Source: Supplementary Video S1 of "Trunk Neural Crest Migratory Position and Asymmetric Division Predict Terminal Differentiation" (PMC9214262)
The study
The authors film living, anaesthetised zebrafish embryos and track single trunk neural crest cells. These cells migrate ventrally in single-file chains, with one leader cell at the front and followers behind. The authors ask how a cell's place in the chain relates to what it becomes.

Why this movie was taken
To follow a leader cell late in migration, between 2 and 3 days post-fertilisation. The embryo is Sox10:mG, which labels neural crest: membranes green, nuclei magenta. Left panel (A): fluorescence. Right panel (B): nuclei in grey, with coloured dots and lines added as cell tracks. L marks the leader; yellow arrowheads are added by the authors to point out events. Lateral view, anterior left, dorsal top; probably near somite 20, as in the related figure. The clock gives minutes past 18 hours post-fertilisation, from 1650 to 2790, probably one frame per 30 min. No scale bar is given.

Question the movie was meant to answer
How does the leader cell behave over this period, and what becomes of it?

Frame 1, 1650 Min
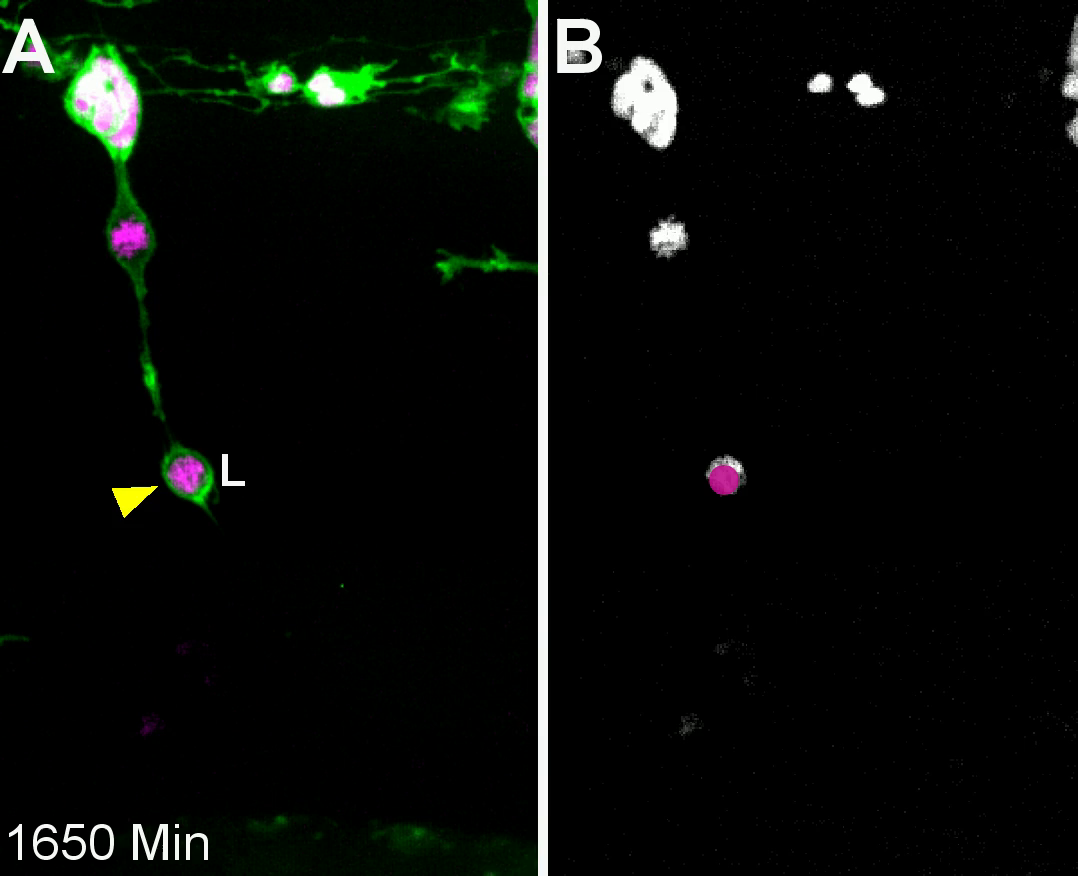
Trunk neural crest cells leave the dorsal neural tube and travel ventrally along the medial pathway as a chain, the leader exploring ahead and the followers trailing in contact behind it. From other work, crest cells on this route form dorsal root ganglion (DRG) neurons and glia, Schwann cells along the motor nerve, and sympathetic neurons near the dorsal aorta. The experiment asks which of these the front cell becomes, and whether it keeps moving, divides or settles first. Sox10:mG outlines each cell's membrane and marks its nucleus.

At about 45.5 hpf the chain is sparse and stretched. A compact dorsal group with bright, crowded nuclei is probably the forming DRG, with fine processes running along the axis at its level. Below it, one follower has a spindle-shaped body and is joined to the leader by a long, thin, varicose process. The leader is rounded, with a short ventral process, so it has not fully lost its polarity. Its rounding and mottled chromatin could mean it is approaching mitosis, perhaps what the arrowhead marks, but a pause in migration would also round it. The follower's ragged, compact chromatin likewise suggests condensation. Neither cell has visibly divided, and a single frame cannot show whether the leader is still advancing.

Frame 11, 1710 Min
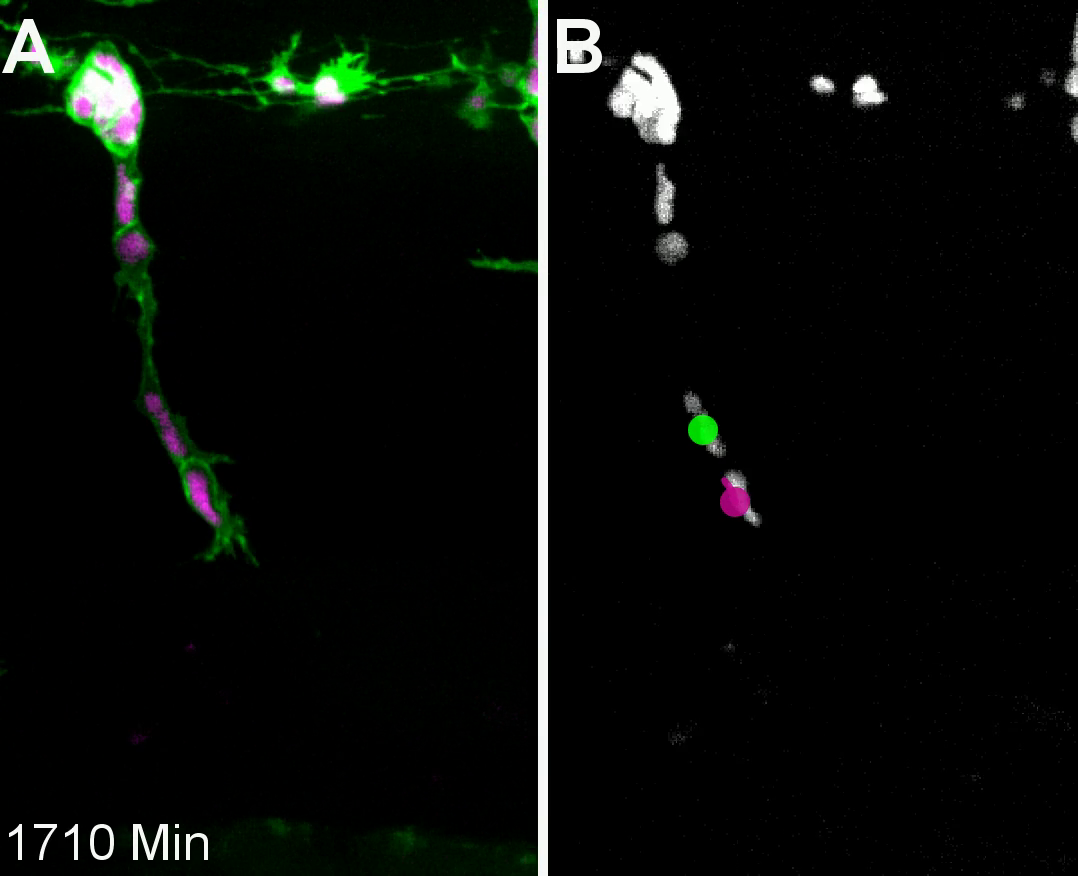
The leader has divided and its front daughter has already resumed leading, so its earlier rounding was mitotic rather than a migratory pause. By 1680 min two nuclei lie end to end along the chain, separated by membrane: the authors' LP (proximal) and LD (distal). Division along the migration axis keeps both daughters in single file. It also gives them unequal positions: LD faces the open ventral path, while LP lies between LD and the trailing process. By 1710 min LD has spread a branched ventral protrusion, probably actin-driven, and its nucleus has shifted slightly ventrally. LP is long and thin, without a comparable front. Contact between the sisters may restrict protrusion to LD's free side, but an inherited difference is possible too.

The follower also divided along the chain within the same 30 min, and its daughters' chromatin now looks diffuse, consistent with return to interphase. The near-synchrony could be a shared cue or chance. Neither leader daughter shows a recognisable fate yet.

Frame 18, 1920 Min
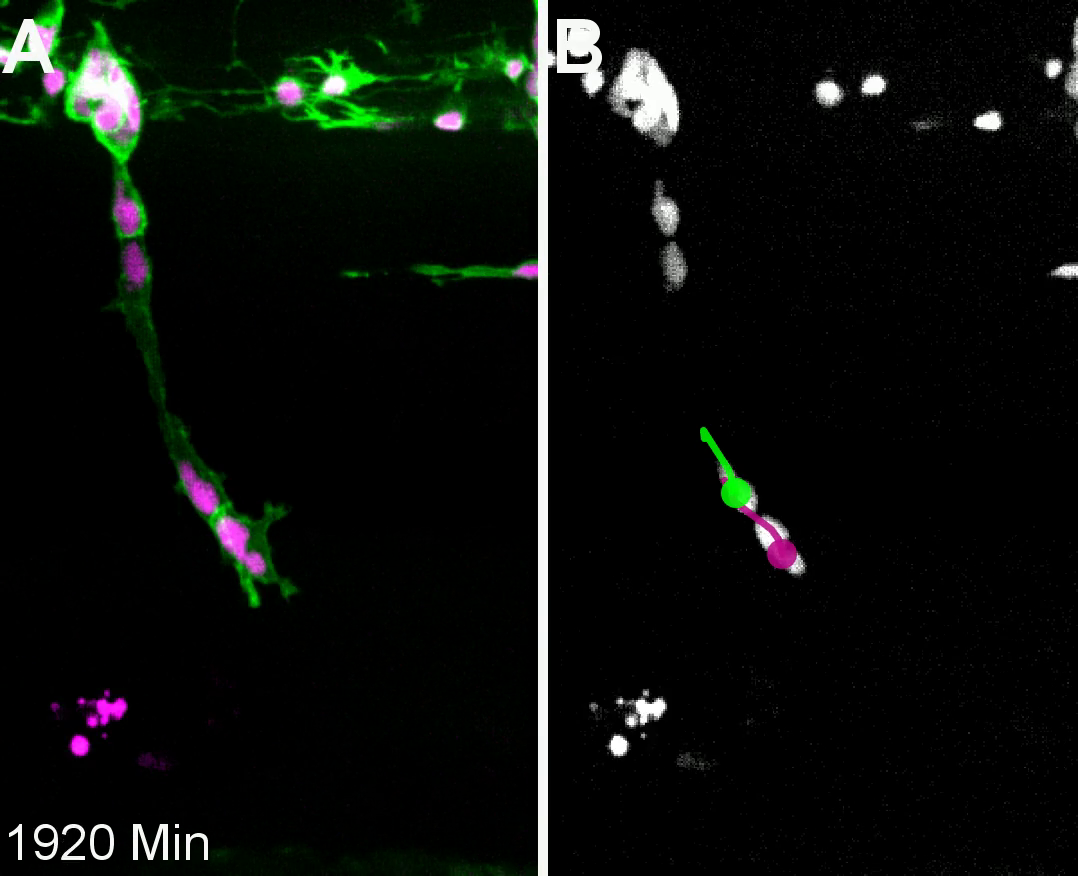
The leader's daughters advance together in one short burst and then nearly stop, so migration is now in bursts. Almost all of the advance falls between 1710 and 1740 min, when both nuclei move by more than half a nuclear length, in file and in contact. Over the next three hours they creep so little that ventral tissue growth could account for it, although LD keeps its protrusions active: one main ventral process dominates at 1770–1860 min, then shortens and gives way to several branches by 1920 min. Protrusion is therefore uncoupled from net advance, as if LD is sampling its surroundings for a cue or substrate, or beginning to settle. LD's nucleus is long and lobed, probably deformed in a narrow path. It now looks about 1.5 times the projected area of LP's, although the two were similar at 1680 min. Front cells in these chains are known to be larger than followers (PMC4893160), but flattening or depth could also exaggerate the difference.

The follower's daughters stay just below the probable DRG, keeping a long membrane bridge to LP as the gap widens. Their lag suggests position-dependent behaviour, but not yet fate.

Bright, rounded nuclear-marker fragments appear ventrally only at 1920 min. They could be debris from a dying cell, perhaps inside a phagocyte, but all four tracked chain nuclei remain intact.

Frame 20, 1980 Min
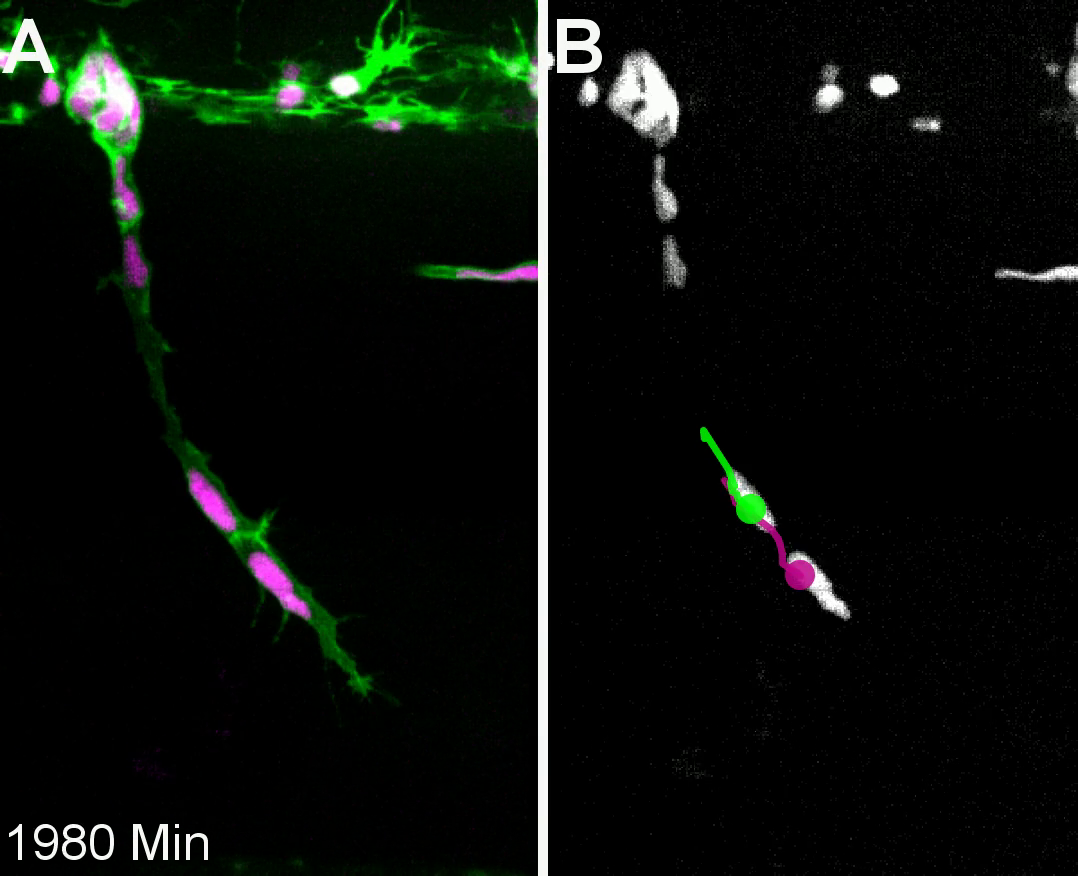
LD ends its pause by committing to one direction, so the earlier branching looks more like sampling than settling. At 1950 min one ventral, posterior-leaning process already dominates, with finer branches on the other side, while the nucleus has barely moved. By 1980 min that process is long and tapered, tipped by a small growth-cone-like front with filopodia, and LD's nucleus has followed it. Protrusion first, then nuclear translocation, fits actin-driven extension and adhesion followed by actomyosin pulling. A local guidance cue probably selects the winning branch, but none is labelled here.

LP advances less, so the sisters' nuclei separate while a membrane contact persists between them. Both nuclei are elongated, consistent with stretching along the path.

The upper follower's nucleus draws out and shifts dorsally towards the probable DRG, perhaps beginning to join it, while its sister stays put.

The ventral fragments move away by 1950 min and are gone by 1980 min, which favours a mobile carrier such as a macrophage over stationary debris.

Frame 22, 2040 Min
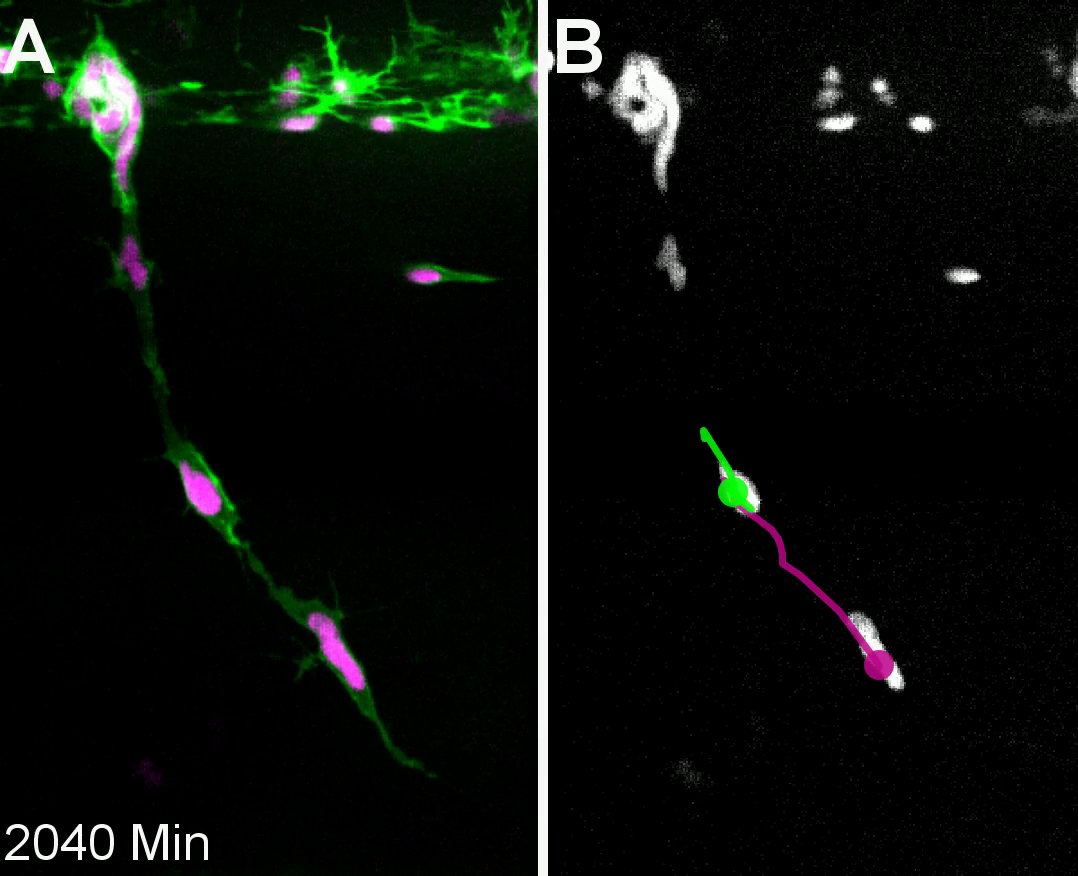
LD is now in sustained directional migration and leaves its sister behind. Its nucleus advances by similar steps in both half-hours, about one nuclear length in total, while its leading process extends about as fast. That process ends in a spread, filopodia-bearing tip at 2010 min and tapers to a fine thread by 2040 min, so protrusion and nuclear translocation now run together.

LP does the opposite: its nucleus slips slightly dorsally and becomes shorter and broader. The membrane link to LD thins and lengthens but still looks continuous. LP may be recoiling under tension from its dorsal attachment, or losing polarity; early mitotic rounding is possible. The sisters' behaviours have diverged, but their fates remain unknown.

The upper follower's nucleus is drawn out into the probable DRG by 2040 min, supporting the idea that it is joining the ganglion, while its sister stays below.

A separate Sox10 cell posterior to the chain has moved in along the body axis, at the level of the lower follower. Its process pointed toward the chain in earlier frames; by 2010 min its cell body has followed as a compact spindle, which then halts without touching the chain. It could be a pigment or glial precursor, but no marker tells which.

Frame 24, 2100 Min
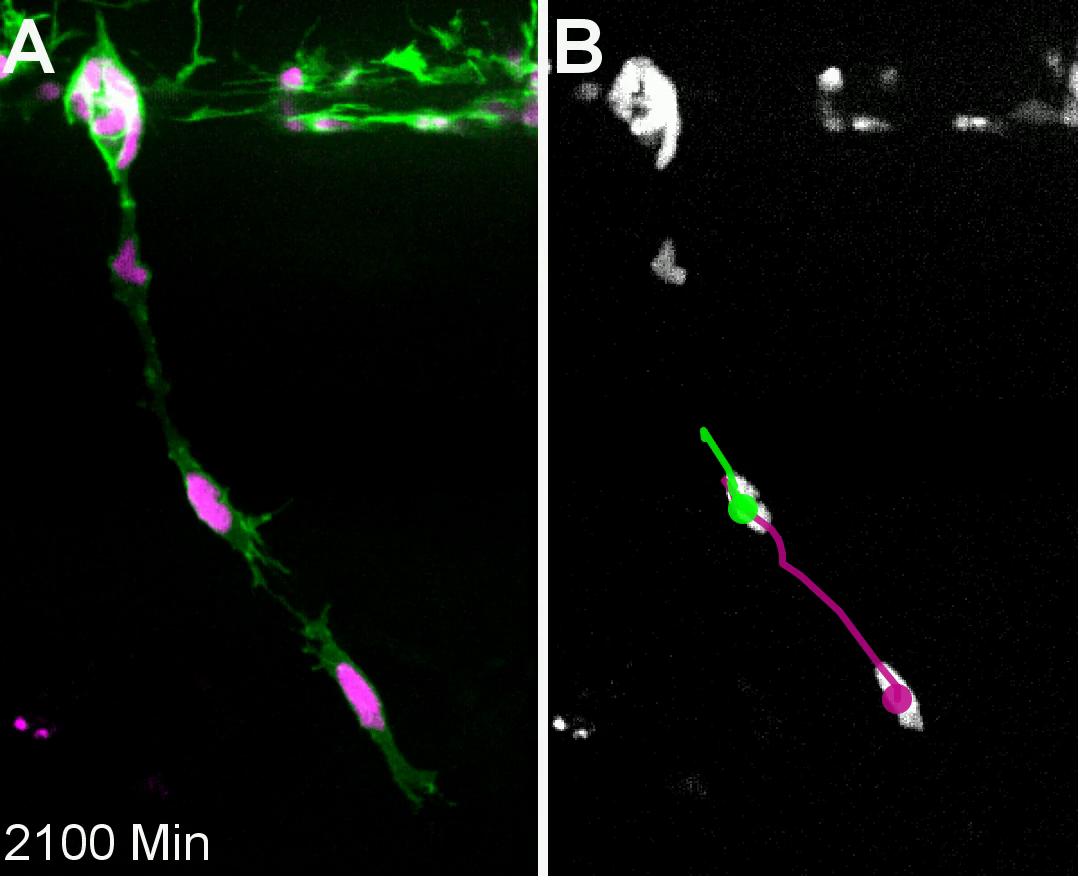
LD brakes, and LP recovers a front of its own. LD's nucleus makes most of its advance by 2070 min and moves little afterwards, while its tip also stalls and changes from a narrow thread into a spread, filopodial end. LD also grows a spiky process on its rear side, facing LP, by 2100 min. Only a faint thread now spans the gap between the sisters, and I cannot tell if it is intact. In younger trunk chains, a leader cut off from its followers turns its protrusions backward and pauses until contact is restored (PMC4893160), so weakened contact is a good candidate for this stop; a boundary or new substrate ahead is another. Nothing yet shows permanent arrest.

LP's nucleus lengthens again and edges ventrally as a fan of filopodia grows from its leading side. That weakens my suggestions of mitotic rounding and lost polarity. Reduced contact with LD may have released protrusion.

The upper follower's nuclear tail draws into the probable DRG, while its sister holds position. The separate axial cell is gone by 2070 min, having left the imaged depth or died.

Branched cells dorsally realign along the axis, probably Sox10-positive oligodendrocyte precursors in the spinal cord. Compact ventral puncta reappear by 2100 min, compatible with a mobile phagocyte or new cell death.

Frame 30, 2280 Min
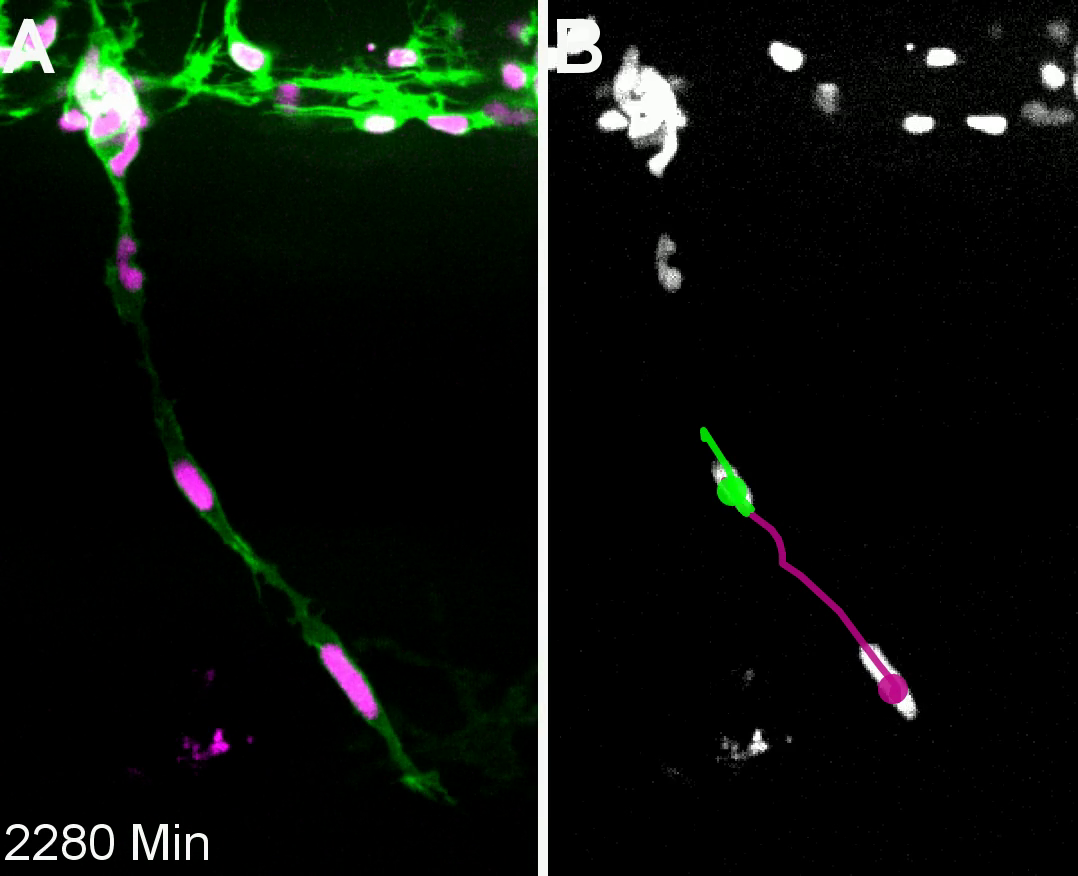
LD and LP have stopped advancing, and the chain has reconnected. By about 2160 min LP's filopodial front and LD's rear-facing process meet in a broader membrane link, so both sisters probably rebuild the contact. LP keeps a filopodial tuft there at 2190 min and fine side filopodia at 2250 min, and is smooth by 2280 min. Exploration therefore fades only after contact returns; contact might restrain it, but the delay weakens a direct effect. Both nuclei then slip slightly dorsally, LP's mainly late, while LD's forked tip stays near the same level. LD is therefore anchored but still exploring, and it does not resume its advance although contact is back. Tension along the chain could draw the cell bodies back, though tissue growth might contribute.

A dim, flat, branched cell becomes visible posterior to LD and spreads beside its process. It shows no nuclear signal and may be a pigment cell at another depth, so contact with LD is unproven.

Smooth, slender cells in line would suit Schwann cell precursors on a motor nerve, but no axon or fate marker is shown, and a sympathetic precursor remains possible. The lower follower's nucleus becomes kinked and, by 2220 min, bilobed without dividing. Its sister's nucleus keeps a crescent shape on the ventral edge of the probable DRG.

The ventral puncta travel toward the chain, cluster and disperse again, strengthening the case for a mobile phagocyte.

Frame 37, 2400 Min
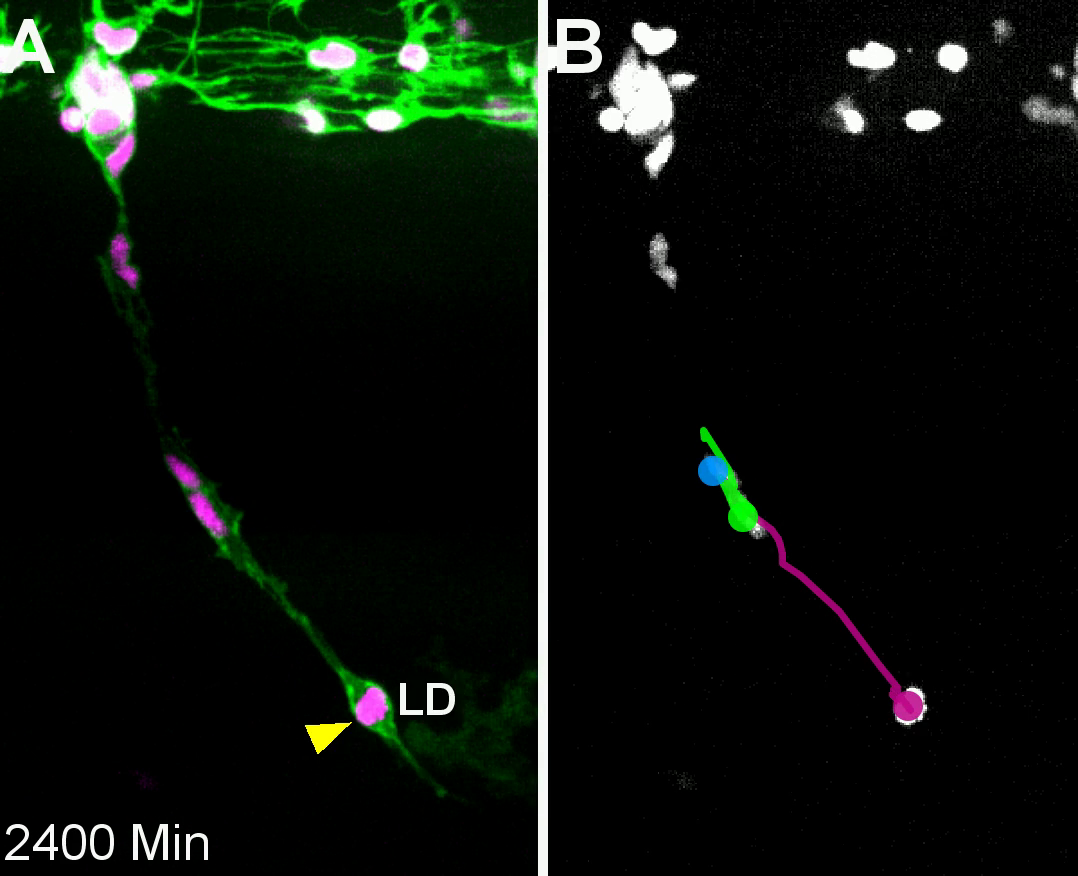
The leader's daughters return to division, LP first. By 2310 min LP has rounded up with its chromatin aligned in a metaphase plate across the chain, so its spindle points along the path. By 2340 min two compact nuclei lie in file, and they lengthen by 2400 min as the daughters re-enter interphase. LP keeps its ventral process to LD during mitosis, while its dorsal link to the follower thins to a barely visible thread at 2310 min and is clearer again by 2340 min. Rounding therefore strains the chain without dismantling it, and the ventral daughter has rebuilt a broader process toward LD by 2370 min.

LD makes one more push before dividing. Its tip changes from a fork into a single long process that reaches further posteriorly by 2340–2370 min, and its nucleus advances by about a third of its length. By 2400 min the process has shortened and the nucleus has become a compact, mottled ball with thin processes on both sides. This is probably mitotic entry, though LD has not divided. From the leader's mitosis, LP took about 11 h to metaphase and LD about 12.5 h to rounding, a little below the 13.6 ± 1.2 h reported for leaders in younger trunk chains (PMC9129880).

LP's late dorsal slip may therefore partly reflect mitotic preparation. Division shows LP is still cycling, but does not separate Schwann precursor from sympathetic progenitor. The lower follower remains undivided.

